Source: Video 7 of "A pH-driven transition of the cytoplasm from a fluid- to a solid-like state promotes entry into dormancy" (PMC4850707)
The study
The authors manipulate energy supply and cytosolic pH in budding yeast, fission yeast and Dictyostelium, and examine the physical properties of the cytoplasm and of whole cells. One approach is to digest away the cell wall of fission yeast (making a spheroplast) and film the cell by brightfield.

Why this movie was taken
It follows one Schizosaccharomyces pombe spheroplast (the paper's assays use wild-type strain L972) after a change of solution. Before filming, it was kept for 4.5 h in pH 6.0 phosphate buffer with wall-digesting enzymes, 1 M sorbitol and 2 mM DNP, a protonophore that equilibrates internal with external pH. Directly before recording it was washed with EMM5 growth medium containing 1% glucose and 1 M sorbitol; sorbitol osmotically stabilizes the cell. Single brightfield panel, greyscale, no fluorescent marker. The printed clock runs from 0 to 582 min over 195 frames, so about 3 min per frame if evenly spaced. No scale bar is visible in the frames supplied.

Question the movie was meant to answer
How does the spheroplast look and behave over time after transfer from the acidic DNP buffer to glucose medium?

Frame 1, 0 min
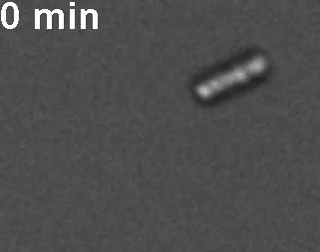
A fission yeast cell is normally a rod because a stiff glucan and galactomannan wall contains its turgor, while microtubules and actin direct new wall growth to the tips. The plasma membrane has little shape-holding strength of its own, so in other work a wall-less cell with a fluid cytoplasm rounds up into a sphere, with sorbitol keeping it from bursting. Cytosolic pH depends on energy: glycolysis supplies ATP, and the proton pump Pma1 uses it to expel protons and hold the cytosol near neutral. DNP short-circuits that gradient, so this cell should have been close to pH 6 and short of ATP for hours. Washing in glucose removes the protonophore and refuels the pump, testing whether the cell's mechanical state depends on that acidified, starved condition.

At this moment the spheroplast is still a straight, blunt-ended rod, despite 4.5 h in wall-digesting enzymes. Its refractile interior has several denser spots along the axis, possibly organelles or condensed material, though brightfield focus can also produce them. The retained rod suggests that the cytoplasm itself is solid-like enough to resist rounding. Undigested wall could give the same shape, and one frame cannot separate the two; whether the rod relaxes after recovery will be informative.

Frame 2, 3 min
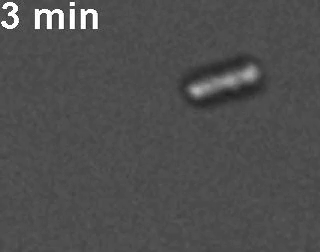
The spheroplast keeps its rod shape through the first minutes in glucose, so whatever holds that shape has not yet given way. The whole cell has drifted and turned slightly without bending or rounding at its ends, as a loosely attached solid body would, and this is more likely passive settling after the wash than activity of the cell. The interior keeps its broad layout, with a gap still setting off one end, and the slight blurring of the denser spots could be a focus change rather than loss of internal structure.

In other yeast work, cytosolic pH can begin to recover within minutes of glucose return. Here pH is not measured, so the cell may still be acidic and short of ATP, or its pump may have restarted while the cytoplasm is slower to soften. Residual wall remains an equally good explanation for the unchanged rod.

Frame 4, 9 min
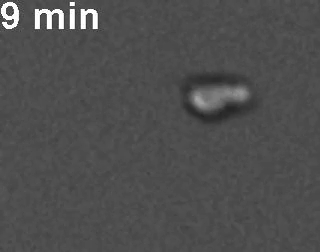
The spheroplast has begun to lose its rod shape: one half is rounding up while the other is still a narrow cylinder. The cell was still a straight rod at 6 min, although already slightly broader than at 3 min, so softening or rehydration may have begun before this visible yielding. The swollen half bulges mainly to one flank as the whole cell shortens by about a sixth, which suggests that contents are being redistributed toward a rounder form, probably with some water uptake. Its interior now looks smoother, with dense material along its outer edge.

An intact wall could not permit this bulge, so any wall left over that half must be incomplete or weak. The timing fits a cytoplasm that softens as glucose restores ATP and Pma1 raises pH, letting membrane tension and osmotic pressure reshape the cell. The abrupt, one-sided onset also fits cytoplasm pushing out through a gap in residual wall, with the narrow end still sheathed; in other work, energy-depleted fission yeast protoplasts that had only partly left the wall rounded up just where they were free (PMC6857596). Both may apply: softened contents would escape a wall remnant more easily.

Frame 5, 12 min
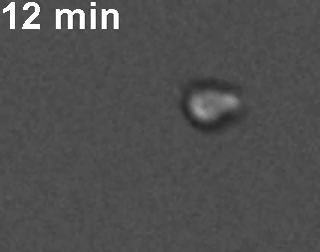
The spheroplast is drawing its narrow end into the rounding body, so the cell is now a short pear. Overall length has dropped by roughly a sixth in 3 min while the body has widened by about a fifth, and the projection is shorter but still about as thick. This favours contents moving from one half to the other over swelling alone, though volume cannot be measured securely here. Membrane tension would drive such a flow, because the more tightly curved narrow end is under higher pressure than the wide body.

A simple fluid-filled membrane bag would round up within seconds, yet this cell is taking minutes. Either the cytoplasm is still very viscous and softening gradually, probably as ATP and pH recover, or a wall remnant is holding back the narrow end. The pear shape cannot decide between them, because glucose-fed fission yeast pass through similar teardrops for minutes while their wall is being digested. No empty sheath is visible where that end withdrew; shed sheaths can be seen in brightfield of energy-depleted cells leaving their walls, so this weakly favours softening, but a small or thin remnant could still escape notice. The dense material still lines the body's far edge, so the interior has not fully mixed.

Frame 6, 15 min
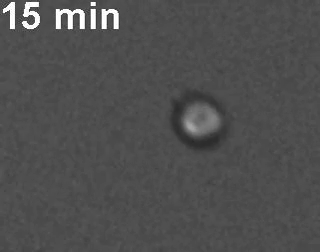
The spheroplast has almost finished rounding: its narrow end has merged into the body, leaving a nearly spherical cell with slightly flattened sides. Its long axis shortened by about a quarter in 3 min, more than in the previous interval, while the body widened only modestly. This fits the remaining contents flowing into one compartment, although a projection tilted along the viewing axis would also look shorter.

The cell therefore went from rod to near-sphere within about 9 min of yielding, after hours of holding its shape in acidic DNP buffer. That favours a cytoplasm that has become fluid enough for membrane tension to reshape it, probably as ATP and pH recover. Release from a wall remnant remains possible: a small nub on the outline could be a wall fragment or debris, but it does not lie where the narrow end withdrew. Dense material persists along the same edge, and a paler-contrast central region, possibly the nucleus or a vacuole, is now visible, so the interior remains organized rather than fully mixed.

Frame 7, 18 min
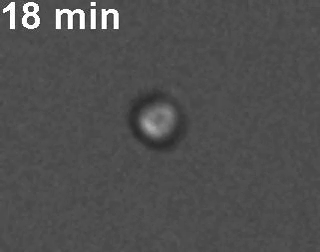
The spheroplast has finished most of its rounding: the blunt corner left by the narrow end has smoothed away, and the outline is now almost circular. Shape change is much smaller than in the previous 3 min, as expected when membrane tension drives it, because pressure differences between regions fade as curvature evens out. The cell has not obviously enlarged, so sorbitol is probably still balancing its osmotic pressure.

The cell has also drifted by somewhat less than its own diameter, probably passively, since a spheroplast has no known means of crawling. No empty sheath is visible where it lay, and the nub is no longer distinct, which slightly weakens escape from a wall remnant, although a thin or attached remnant could go unseen. The dense material and central region keep their arrangement, so the cell moved with little rotation and the softened cytoplasm has not thoroughly mixed its larger structures. Roundness alone does not show that pH or metabolism has recovered; renewed growth would be stronger evidence.

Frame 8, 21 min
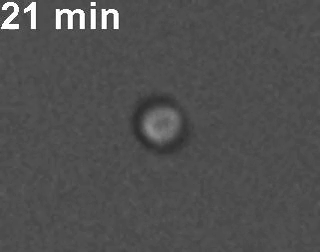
The spheroplast has settled into an almost perfect circle in outline and has stopped changing shape, apart from the loss of a last slight irregularity at its edge. A sphere has the least surface for its volume, so membrane tension has little left to reshape. The cell shows no clear change in size, which suggests that water entry and loss remain nearly balanced in sorbitol, and it shows no sign of bursting.

Its interior has become more even: the refractile material that was concentrated along one edge now forms a more uniform ring around the central region. Contents that were held in place may be spreading through a more fluid cytoplasm, but a slight roll or focus change could produce the same smoothing. The stable sphere shows that the rod shape is not recovering on this timescale. In other work, rebuilding polarity requires new wall, which would take much longer.

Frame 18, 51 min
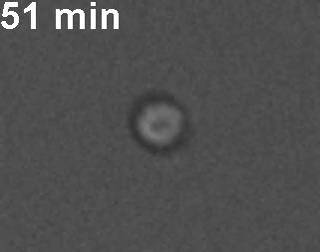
The spheroplast stays spherical and intact for the next half hour while enlarging slowly, its diameter rising by about 8% with no sudden step. That is roughly a quarter more volume, fast for biosynthesis alone in a cell just leaving starvation. Water uptake probably contributes: a refuelled cell can import glucose and ions, and water follows, with no rigid wall to limit expansion. The refractile interior and the outer rim widen together, which makes real swelling more likely than a broadening rim, and the weaker contrast of the interior fits a diluting cytoplasm. Slow focus drift could still add to both.

The central region has become more distinct within the surrounding ring of cytoplasm, and could be the nucleus or a vacuole. No bulge or elongation marks a growth pole, so there is no visible sign of restored polarity. Continued enlargement would argue for metabolic recovery, whereas a plateau would fit osmotic adjustment.

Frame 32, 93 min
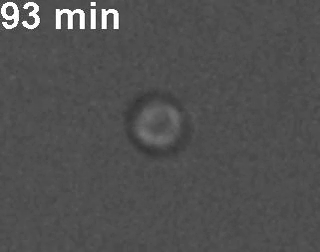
The spheroplast remains an intact sphere for another 42 min and keeps enlarging steadily. Its refractile interior has widened by about a tenth and its outer edge by about 5%, so the dark rim is not simply broadening through defocus. The change means roughly 15 to 30% more volume, a little slower than in the previous half hour. Biosynthesis in a fed fission yeast cell could supply part of it, although continued water uptake probably contributes too. The gradual loss of interior contrast fits diluting cytoplasm, but also some defocus.

The central region shifts and changes outline between frames, and now looks broader and less sharply bounded. Organelles are probably moving or the cell is rolling, either of which is possible in a sphere with fluid contents; a swelling vacuole is a further guess. No bulge, tip or septum has formed, so renewed polarity and division are still not visible. Staying intact suggests that the membrane is coping with osmotic load, and the lack of a plateau makes a brief osmotic adjustment a less complete explanation.

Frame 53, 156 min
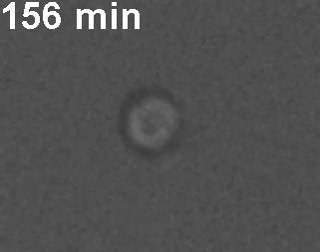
The spheroplast spends another hour as an intact sphere with no sign of polarity, and it goes on enlarging. Interior and outer edge have each widened by about 7 to 9%, or roughly a quarter more volume, at a lower rate than before. Since it rounded up at 18 min the cell has about doubled in volume if it is a true sphere. Over more than two hours that is too large and too sustained for focus drift, so synthesis probably adds to water uptake. Contrast has fallen to about a third of its starting value, which fits a cytoplasm that gains water faster than dry mass, although some of the loss could be focus.

The central region repeatedly changes outline without a lasting trend, which fits mobile organelles or slow rolling, as does the cell's slight drift.

More than 2.5 h after refeeding, the cell has formed no tip or septum. In other work, recovering fission yeast spheroplasts stay round while they regrow wall around the whole surface over several hours (PMC3240611), so wall synthesis could be under way unseen. Sustained enlargement favours metabolic recovery, but the sphere alone does not prove it.

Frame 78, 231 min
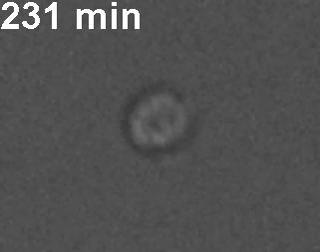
The spheroplast pauses and then resumes enlarging, and it is now starting to depart from a sphere. Its diameter hardly changes from 156 to about 183 min, then rises, so that interior and outer edge are each 6 to 8% wider by 231 min. Biosynthesis in a refuelled cell could supply part of this, with water uptake adding the rest. The pause does not by itself report why growth stopped and restarted.

The outline is only marginally oval from about 180 min, but the bias grows after about 213 min and the cell is now clearly longer along one axis. Membrane tension alone would erase such a bias in a fluid cell, so something may be resisting it, perhaps patchy new wall or cortical actin favouring one axis. Contact with the substrate or a tilt could do the same, and there is no defined tip yet.

The central region has become irregular and the surrounding cytoplasm grainier, which probably reflects rearranging vacuoles or other organelles, although focus also affects this texture. Continued elongation from one end would support restored polarity.

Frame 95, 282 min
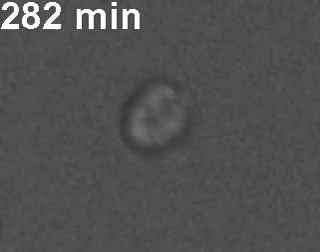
The spheroplast is now elongating from one end, which strengthens the case that it is re-establishing polarity. Its length has increased by roughly 7 to 10% over 51 min with no gain in width. Most of the extension is at the end that has become narrower, giving the cell an egg shape, while the opposite end has stayed nearly in place. The long axis is not fixed: it has swung by about 20 degrees since 231 min as this end advances. The growth site may be shifting before it settles, or the cell may be turning slightly.

Swelling alone would enlarge a bare, fluid cell evenly, so the surface probably now resists expansion unequally. New wall may be stiffening the flanks while Cdc42, actin and secretion focus growth at one end, but neither wall nor polarity proteins are visible here. In other recovering spheroplasts, a patch of the Cdc42 scaffold Scd2 appears and stabilizes where growth later begins (PMC3240611). Expansion through a weak patch of new wall could look similar.

Two darker areas aligned along the long axis around 249 to 264 min have given way to one irregular region, perhaps shifting vacuoles or a nucleus; this is not evidence of division.

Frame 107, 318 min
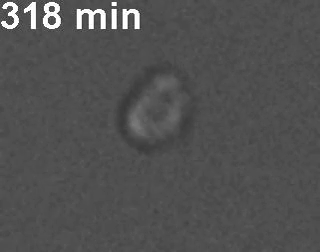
The cell keeps extending from the end that narrowed earlier, so growth along one persistent axis looks increasingly like restored polarity. Its length has risen by roughly another tenth in 36 min while its width has barely changed and the broad opposite end has stayed put. The extension is gradual, with the narrow end becoming better defined from about 306 min.

Rounding took only minutes, as expected of contents flowing under tension, whereas this projection builds over more than an hour. That pace suits delivery of membrane and wall material by secretion, with turgor pushing out the growing end and new wall probably keeping it from collapsing back into a sphere. Slow yielding of a weak wall patch could still look similar.

Refractile material now occupies the narrow end, so cytoplasm has filled the extension, though a narrow tip can also concentrate light. The central region stays in the broad body as a roughly round structure, possibly the nucleus or a vacuole, and no septum is visible.

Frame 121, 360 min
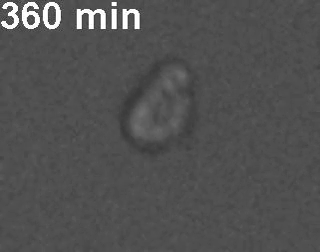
The cell is still pushing out the same end, which is now a blunt, rounded projection on a broad body, so the shape is closer to a pear than an egg. Overall length has grown by about 15% in 42 min, somewhat faster than in the previous interval, while the body has hardly widened and the opposite end has stayed put. The narrow end advances as a rounded dome, as expected if secretion is confined to a polar zone and new wall stiffens behind it. In other work, rounded fission yeast cells rebuild a rod this way around a Cdc42-marked growth zone (PMC3240611). A weak patch still yielding to turgor becomes less likely as the extension persists, but is not excluded.

A slight shoulder on one flank marks where projection meets body; no septum crosses there. The central region changes outline again and now looks drawn out along the long axis, but it was rounder 6 min earlier, so moving organelles or focus may explain this.

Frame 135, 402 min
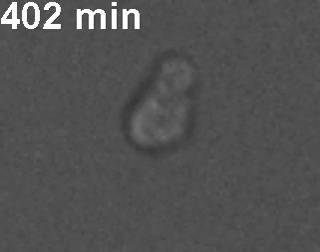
The cell continues to grow from the same end, more slowly, and the projection is becoming a short, rounded lobe set on the body. Overall length rises by about 9% in 42 min, roughly two thirds of the earlier pace, while the body keeps its width and the far end stays put. The end of the projection has broadened and is now slightly wider than the junction behind it, so growth is spreading sideways as well as forward. In other work, new growth zones on fission yeast spheroplasts take the width of a normal cell (PMC3240611); here the widening end suggests that width is less tightly controlled, perhaps because new wall is still soft. Stiffer wall at the junction could explain why the projection does not merge back into the body.

The shoulder has deepened into a notch on one flank, most clearly from about 381 min, while the opposite flank stays nearly straight. This probably marks the junction between rounded body and newly built extension. A dark patch near the neck, clearest from 381 to 390 min, never forms a line across the cell, so it is not evidence of a septum and may be a vacuole or other organelle. The central region is now fainter and patchier, through organelle movement or focus, so nuclear position cannot be judged.

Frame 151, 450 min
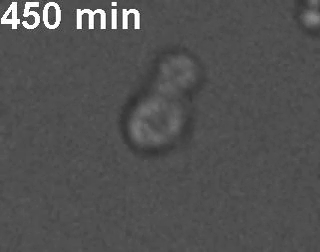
The cell is remodelling into two rounded lobes as it lengthens. Overall length rises by about 7% in 48 min, while the newer lobe becomes about a tenth broader and more bulbous and the original body looks rounder. The flank that was nearly straight is now slightly concave, so the junction has become a neck with indentations on both sides. The growing end is still spreading, perhaps because a wide secretion zone or soft new wall lets turgor inflate it, while stiffer material restrains the neck.

Cytokinesis is another possibility, since an actomyosin ring could tighten the neck. Normal fission yeast builds a septum across the cell, however, and no lasting line crosses here; a darker break at 417 min fades again. The neck remains broad and filled with refractile cytoplasm, so the lobes are probably still continuous. The central region, possibly nucleus or vacuole, is clearer again and stays in the body, with no matching structure evident in the newer lobe.

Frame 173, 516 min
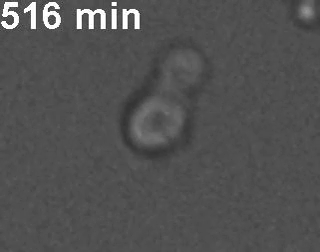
The cell keeps its two-lobed form and goes on extending at about the pace of the previous interval, less than half its fastest rate: length rises by about 8% in 66 min, almost all by advance of the newer lobe, which also widens by about 6%, while the original body barely changes size. A bare membrane around fluid cytoplasm should pull the lobes back together, so the lasting neck supports a stiffened surface, probably new wall. The slower pace could mean that secretion is spread over a broad lobe or that growth is winding down, as fission yeast normally does around division.

Refractile material now forms a more continuous ring around the body's central region, closing on the side facing the neck, whereas the neck and newer lobe look fainter. This could mark partitioning of the cytoplasm, but the edge comes and goes between frames and no lasting septum is visible. The newer lobe may instead be tilting out of focus or filling with vacuoles. The central region has stayed in the body more steadily than before, which fits a nucleus or a large vacuole.

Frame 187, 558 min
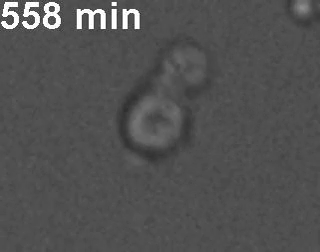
The cell is growing ever more slowly: it keeps its two lobes, and overall length rises by only 3 to 4% in 42 min, a small change that still exceeds frame-to-frame variation. The extension is again at the newer lobe, which also widens by a few per cent, while the original body holds its size. The notch on one flank looks sharper now, but the opposite flank stays shallow, so this is uneven expansion of the newer lobe beside a stiff junction more than a ring constricting evenly. Probably new wall is holding the neck open against membrane tension.

The refractile ring around the body's central region opens toward the neck at times and closes again, and no line persists across the neck, which weakens the partitioning I raised at 516 min. The newer lobe has become grainier, with small dark spots that shift between frames, perhaps vacuoles or other organelles moving in fluid cytoplasm. More than nine hours after refeeding, the cell remains intact and has visibly grown, but has neither divided nor regained a normal rod.

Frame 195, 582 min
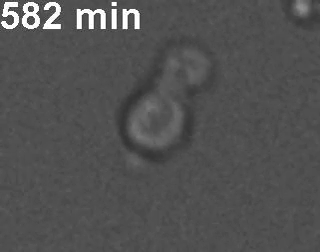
The cell essentially holds its two-lobed form over these last 24 min, with length changing by less than 1%, so extension has paused or become too slow to resolve. The newer lobe may still be widening by about 3%, which would mean diffuse inflation more than tip growth, but this is close to frame-to-frame scatter. The body's refractile ring is again open toward the neck, giving its cytoplasm a teardrop outline continuous with the newer lobe. That further weakens partitioning, and no septum is visible. Dark patches in the newer lobe keep shifting, probably vacuoles or other organelles, though focus contributes.

Over the whole movie, a rod that survived hours of wall digestion rounded within minutes of DNP removal and refeeding, then grew from one end over hours. That later growth shows the cell was alive and makes metabolic recovery likely, so its earlier rigidity was reversible rather than a sign of death. In other work, glucose likewise returned starved, rod-shaped fission yeast spheroplasts to spheres (PMC4811765). A cytoplasm that stiffens when acidified and starved, then softens, fits best. Without pH, volume or wall markers, however, this movie cannot separate pH from ATP effects or from dehydration in sorbitol, or exclude a wall remnant.

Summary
In a fed fission yeast cell, glycolysis supplies ATP and Pma1 expels protons, keeping the cytosol near neutral; DNP and lack of sugar should have abolished both. At 0 min the wall-digested cell was still a straight rod, and it stayed one through 6 min in glucose, broadening slightly. By 9 min one half was bulging, at 15 min the cell was nearly spherical, and by 18–21 min it was round, as expected when membrane tension and osmotic pressure reshape fluid contents. The sphere then enlarged steadily, roughly doubling in volume by 156 min while its contrast fell, probably through water uptake plus synthesis. After a pause to about 183 min it enlarged again, became oval by 231 min, and extended from one end from about 258 min, its long axis swinging before settling. Polarized secretion and new wall probably drove this. The extension grew fastest at about 318–360 min, broadened into a lobe by 402 min, and was joined by a neck at 450 min. Lengthening was unresolvable by 558–582 min, without a visible septum or division.

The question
The movie clearly answers how this spheroplast looked and behaved: it held its rod shape briefly (0–6 min), rounded within minutes (9–18 min), stayed round while enlarging for hours (21–156 min), then grew from one side into a two-lobed cell (258–582 min). It only partly answers why. Rounding after transfer, followed by growth, supports a reversible solid-like cytoplasm that softened on recovery, and glucose also rounds starved fission yeast spheroplasts in other work (PMC4811765). However, this is one cell without an untransferred control, pH or ATP readout, or wall stain. It cannot separate pH from ATP, or exclude release from residual wall. Dehydration matters too: one later study argues that energy-depleted protoplasts keep their rods only when sorbitol has also drawn out water (PMC6857596).

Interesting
1. Rounding probably included swelling. Between 0 and 18 min, estimated volume rises by about a fifth to nearly double, depending on which optical edge is used, while surface area stays within about 15%. A rod rounding at constant volume should give a smaller sphere. Compacted cytoplasm may have rehydrated until the membrane was taut. Low to moderate confidence, since brightfield edges mislead; test with a membrane dye, 3D imaging and quantitative phase.

2. One growth site emerged after about 4 h, and its axis shifted before settling. Old tip memory is less likely than spontaneous Cdc42 polarity, because in other recovering spheroplasts Cdc42 regulators lose their pattern and Tea1 is dispensable (PMC3240611). One-sided growth is clear, its origin unknown. Test by marking the old tips before digestion and filming Scd2 or a Cdc42-GTP reporter throughout.

3. The cell grew a bulbous lobe that widened steadily but did not visibly divide in 9.7 h. In other work, new growth zones match normal cell width (PMC3240611), so width control or wall stiffness may be impaired here; a cell-cycle delay could explain the missing division. Absence of a septum is moderately certain; the cause is a guess. Test with calcofluor, a nuclear marker and a myosin-ring marker.

